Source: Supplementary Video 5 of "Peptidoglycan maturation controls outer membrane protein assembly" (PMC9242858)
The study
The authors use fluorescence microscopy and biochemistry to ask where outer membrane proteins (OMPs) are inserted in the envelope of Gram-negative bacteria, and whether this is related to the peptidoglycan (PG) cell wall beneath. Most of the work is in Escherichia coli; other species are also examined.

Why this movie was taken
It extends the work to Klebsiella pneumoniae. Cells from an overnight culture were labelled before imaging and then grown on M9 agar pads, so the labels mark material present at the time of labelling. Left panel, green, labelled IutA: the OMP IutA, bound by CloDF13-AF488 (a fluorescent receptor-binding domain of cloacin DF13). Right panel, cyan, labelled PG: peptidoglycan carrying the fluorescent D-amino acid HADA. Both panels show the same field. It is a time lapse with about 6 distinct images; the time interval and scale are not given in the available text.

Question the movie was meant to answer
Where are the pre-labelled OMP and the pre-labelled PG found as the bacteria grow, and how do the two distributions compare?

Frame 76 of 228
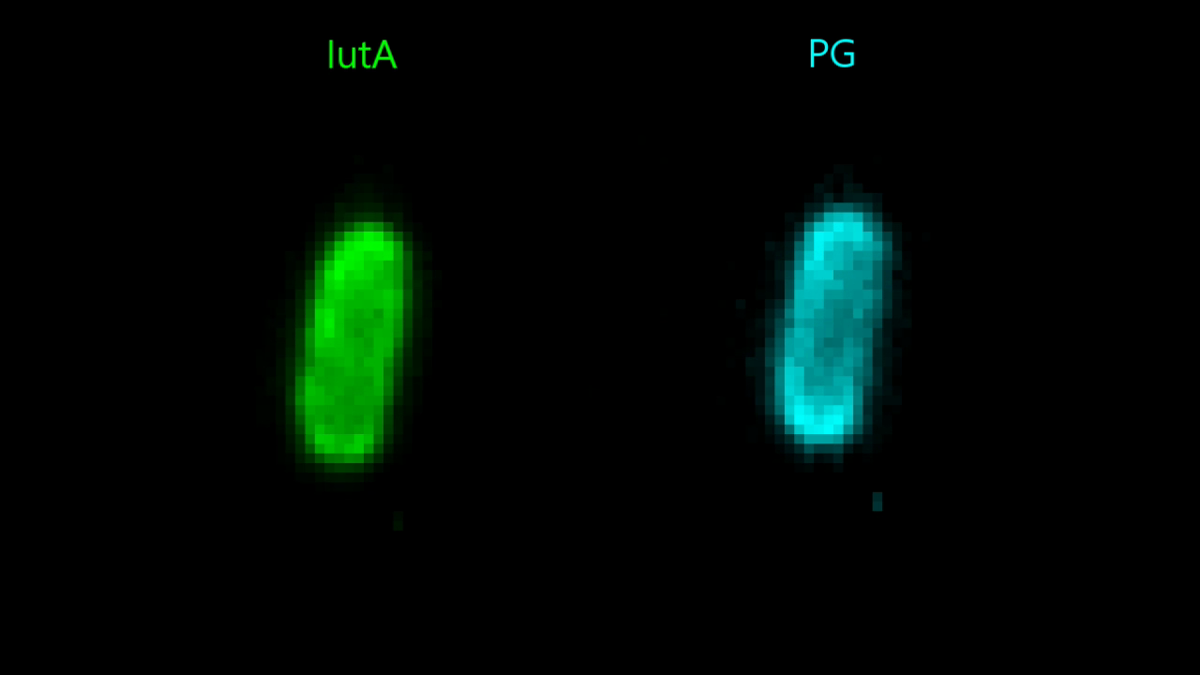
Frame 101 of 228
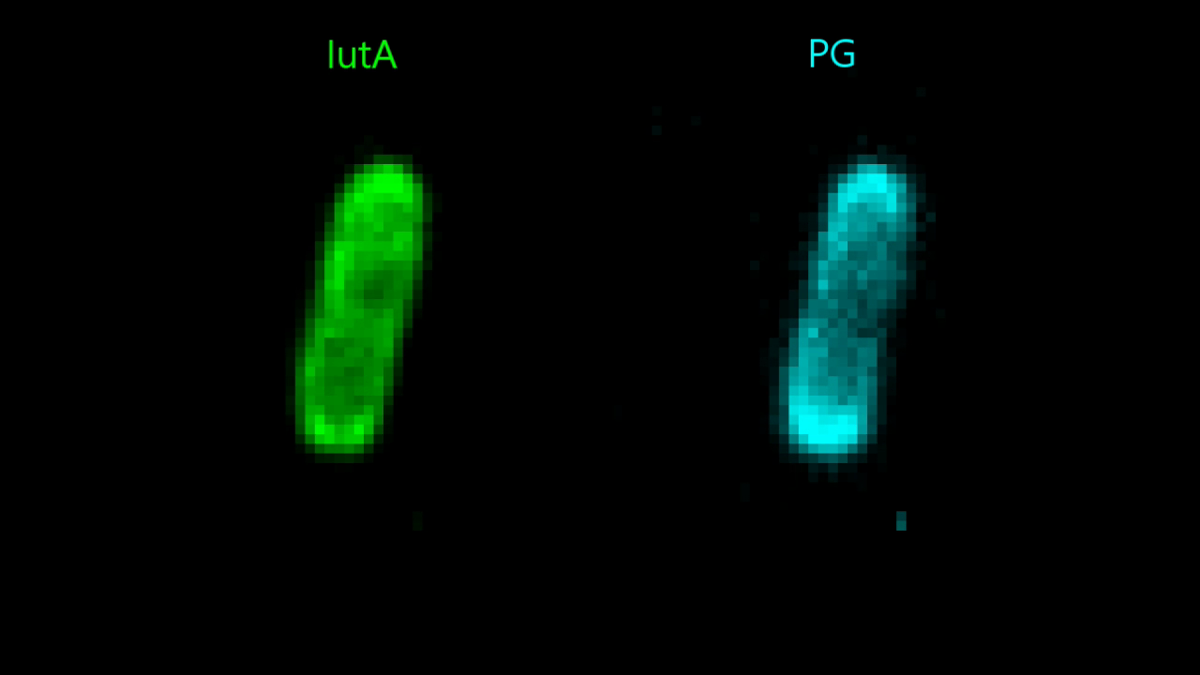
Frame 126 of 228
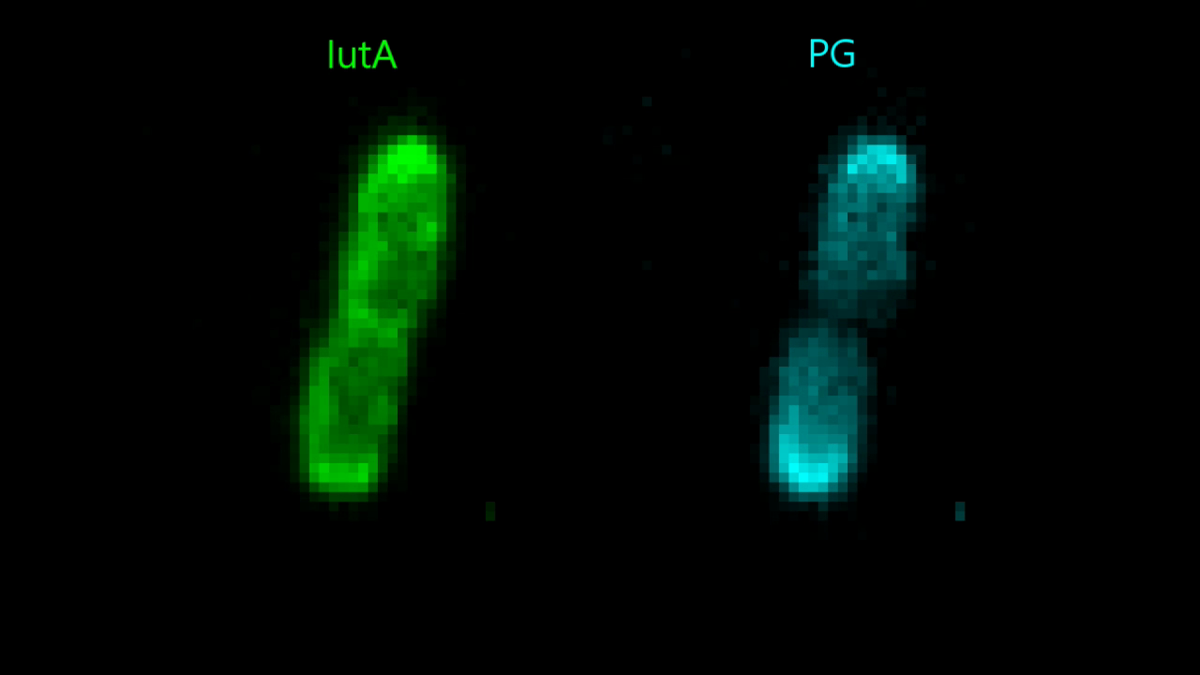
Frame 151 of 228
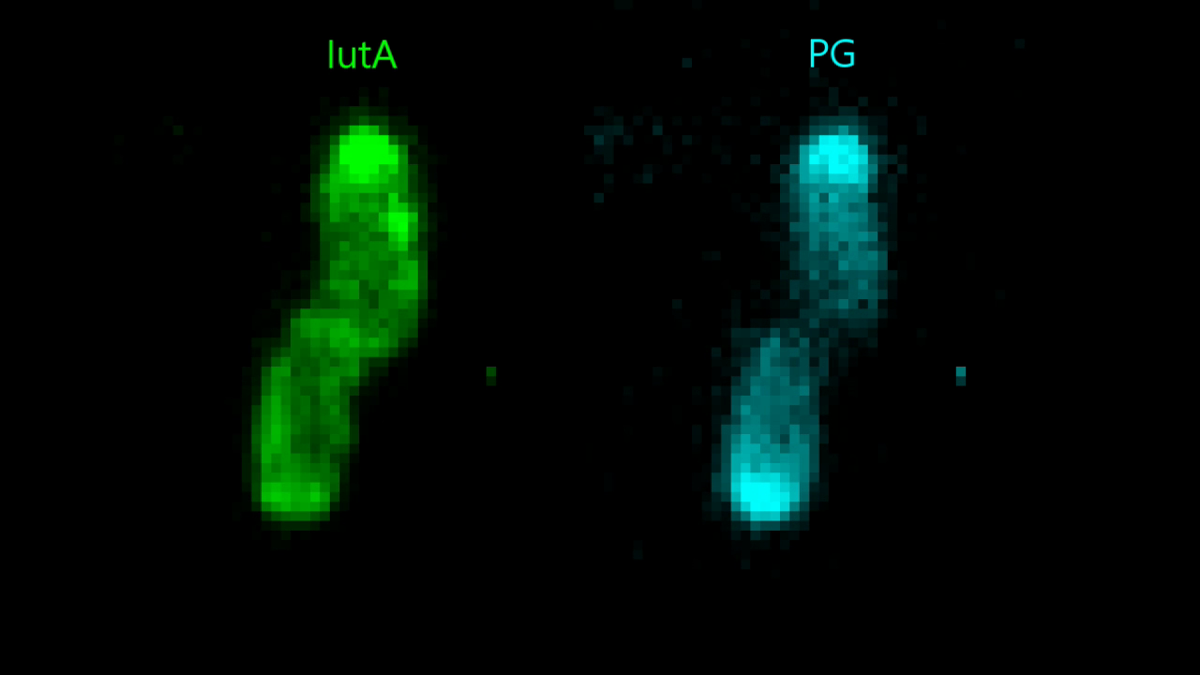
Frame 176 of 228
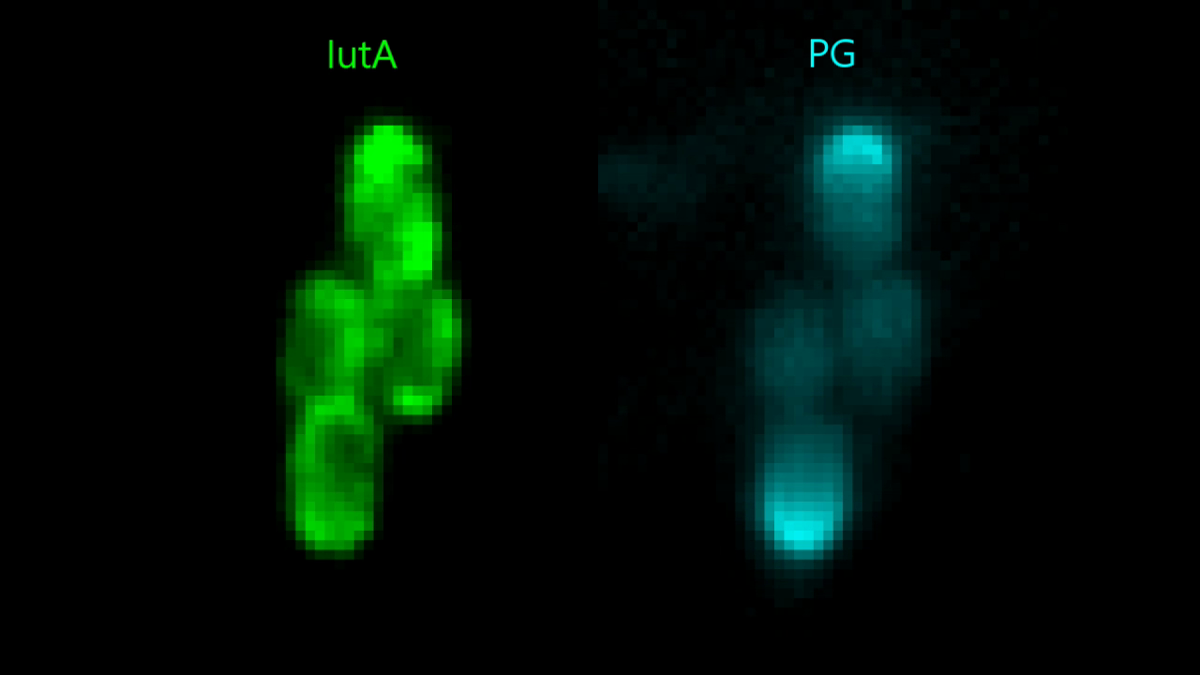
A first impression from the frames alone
Old IutA bridges the first septum where old PG is almost absent. Frames: at frame 126 PG has a clear mid-cell gap, while IutA crosses the same constriction as a modest band; the bridge persists at frame 151. Knowledge: in E. coli the septum is a main site of OMP insertion, so old OMP should be depleted there. Inference: at division the two layers may uncouple for a time, with old OM drawn over newly made septal PG before new OMP enters. Invaginating membrane seen edge-on could add signal and give the same look. This is the clearest local exception to matched dilution of the two labels.

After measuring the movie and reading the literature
Outer membrane label persists where wall label fades
In one filmed Klebsiella lineage the old cell-wall label fades at the division site while an outer-membrane protein label forms a band there, but the movie cannot tell whether that band is old protein carried inwards or new protein that picked up leftover dye.

What cannot be settled comes first: this file has no test of whether the IutA at the division site is old, and no membrane dye. The cause is therefore open.

When a Gram-negative rod divides, wall and outer membrane must both grow inwards at mid-cell. A Klebsiella cell labelled on the outer membrane protein IutA and on its wall was left to grow. The first reader saw old IutA crossing the first division site where old wall label was nearly gone.

The observation holds for the first division site of the one filmed lineage, in both images of the window. In the central strip, wall label falls to 0.32 and 0.41 of its flanks, while IutA there is 1.30 and 1.23. One of two later junctions repeats it; the other is confounded, and the wall image is blurred. The band is mild: across the full cell width IutA is only 1.07 and 1.21 of flank. Contrast appears reset between images and the background is clipped, so 'almost absent' wall is unproven, but rescaling cannot turn a dip into a peak. By eye, one further Klebsiella cell and some Pseudomonas cells in the paper look alike.

I favour, at about 50%, old outer membrane folded into a site where the wall is new. The paper reports that new wall precedes new outer membrane protein at septa. Its averages of FepA in reviving E. coli, with fepA said to be suppressed, also show a small mid-cell peak, and a smaller one before revival. Edge-on membrane alone gives 1.2-1.5 for flat septa at uniform density, but nothing for rounded ones. No enrichment is required.

The main rival, at about 35%, is new IutA labelled by leftover probe. M9 switches IutA on, with bright septa by 65-80 minutes. IutA relative to the old poles rises from 2.28 to 3.76, which goes against conserved label, but the wall control also rises, from 2.04 to 2.78.

The nearest paper is the source itself, which pictures the pattern without discussing it. Old LamB trapped at E. coli septa is also known, as is outer membrane spanning divided wall in Myxococcus. What remains new is a measured contrast between the two labels in one Klebsiella lineage.

The deciding experiment adds excess unlabelled or differently coloured CloDF13 after labelling, with a membrane dye. If competitor removes the band, it was new protein.

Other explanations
1. New IutA labelled during growth by leftover or re-binding CloDF13-AF488 (about 35%). For: M9 induces IutA, signal rises by 50 min with bright septa at 65-80 min (Ext. Data Fig. 5A), while Fig. 5G spans 0-65 min; no CloDF13 wash in the Methods passages I read. Total/caps rises 2.28 to 3.76 for IutA, 2.04 to 2.78 for PG. Against: the PG control also rises, so the test is biased; bright old poles show that much label is old. Not excluded.
2. Edge-on geometry alone. Part of the best explanation; cannot create IutA signal where there is no labelled IutA, nor explain dark PG in the same fold.
3. Display scaling (about 5%). Can exaggerate the PG gap, cannot invert sign.
4. Overlap of daughter ends or defocus (about 10%). Plausible at 151 and in image 176, where cells abut; less at 126. Overlap should raise PG too, and PG is low.

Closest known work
Nearest: PMC9242858 (source, opened). New PG precedes new OMP at septa, including K. pneumoniae; it pictures the pattern in 5G and plots a small mid-cell peak of FepA in reviving E. coli. Left as new: measuring, in one Klebsiella lineage, pre-labelled IutA up where old PG is down.
PMC3459847 (opened, passages): old labelled LamB becomes trapped at the E. coli septum and stays in the new pole; the peer result for old OMP. No PG label.
PMC12132463 (opened, passages; preprint): M. xanthus OM stays continuous across divided PG, and OM signal surges when tethering makes it invaginate. Different species, general OM signal; says E. coli OM follows PG closely.
PMC11912417 (opened, passages): old OmpF goes to poles, old LPS stays more uniform; no septal old-PG comparison in passages read.
PMC7066135 (opened, passages): Pal gathers at septa; not old OMP against PG.
PMC4458516, PMC5533458: search abstracts only.

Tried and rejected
Clipping as sole cause: rejected, cannot invert sign. Misregistration: rejected in images 135 and 160. Strip width: sign holds at all five widths, but the full-width excess shrinks to 1.07 and 1.21, so 'strong peak' is withdrawn. Cap-normalised total as proof of new label: not decisive, PG rises too. Absolute intensity over time: unusable. Geometry model: depends on assumed septum shape. Second-generation junctions: 1 of 2 clear, PG blurred. Figure cells were judged by eye only.

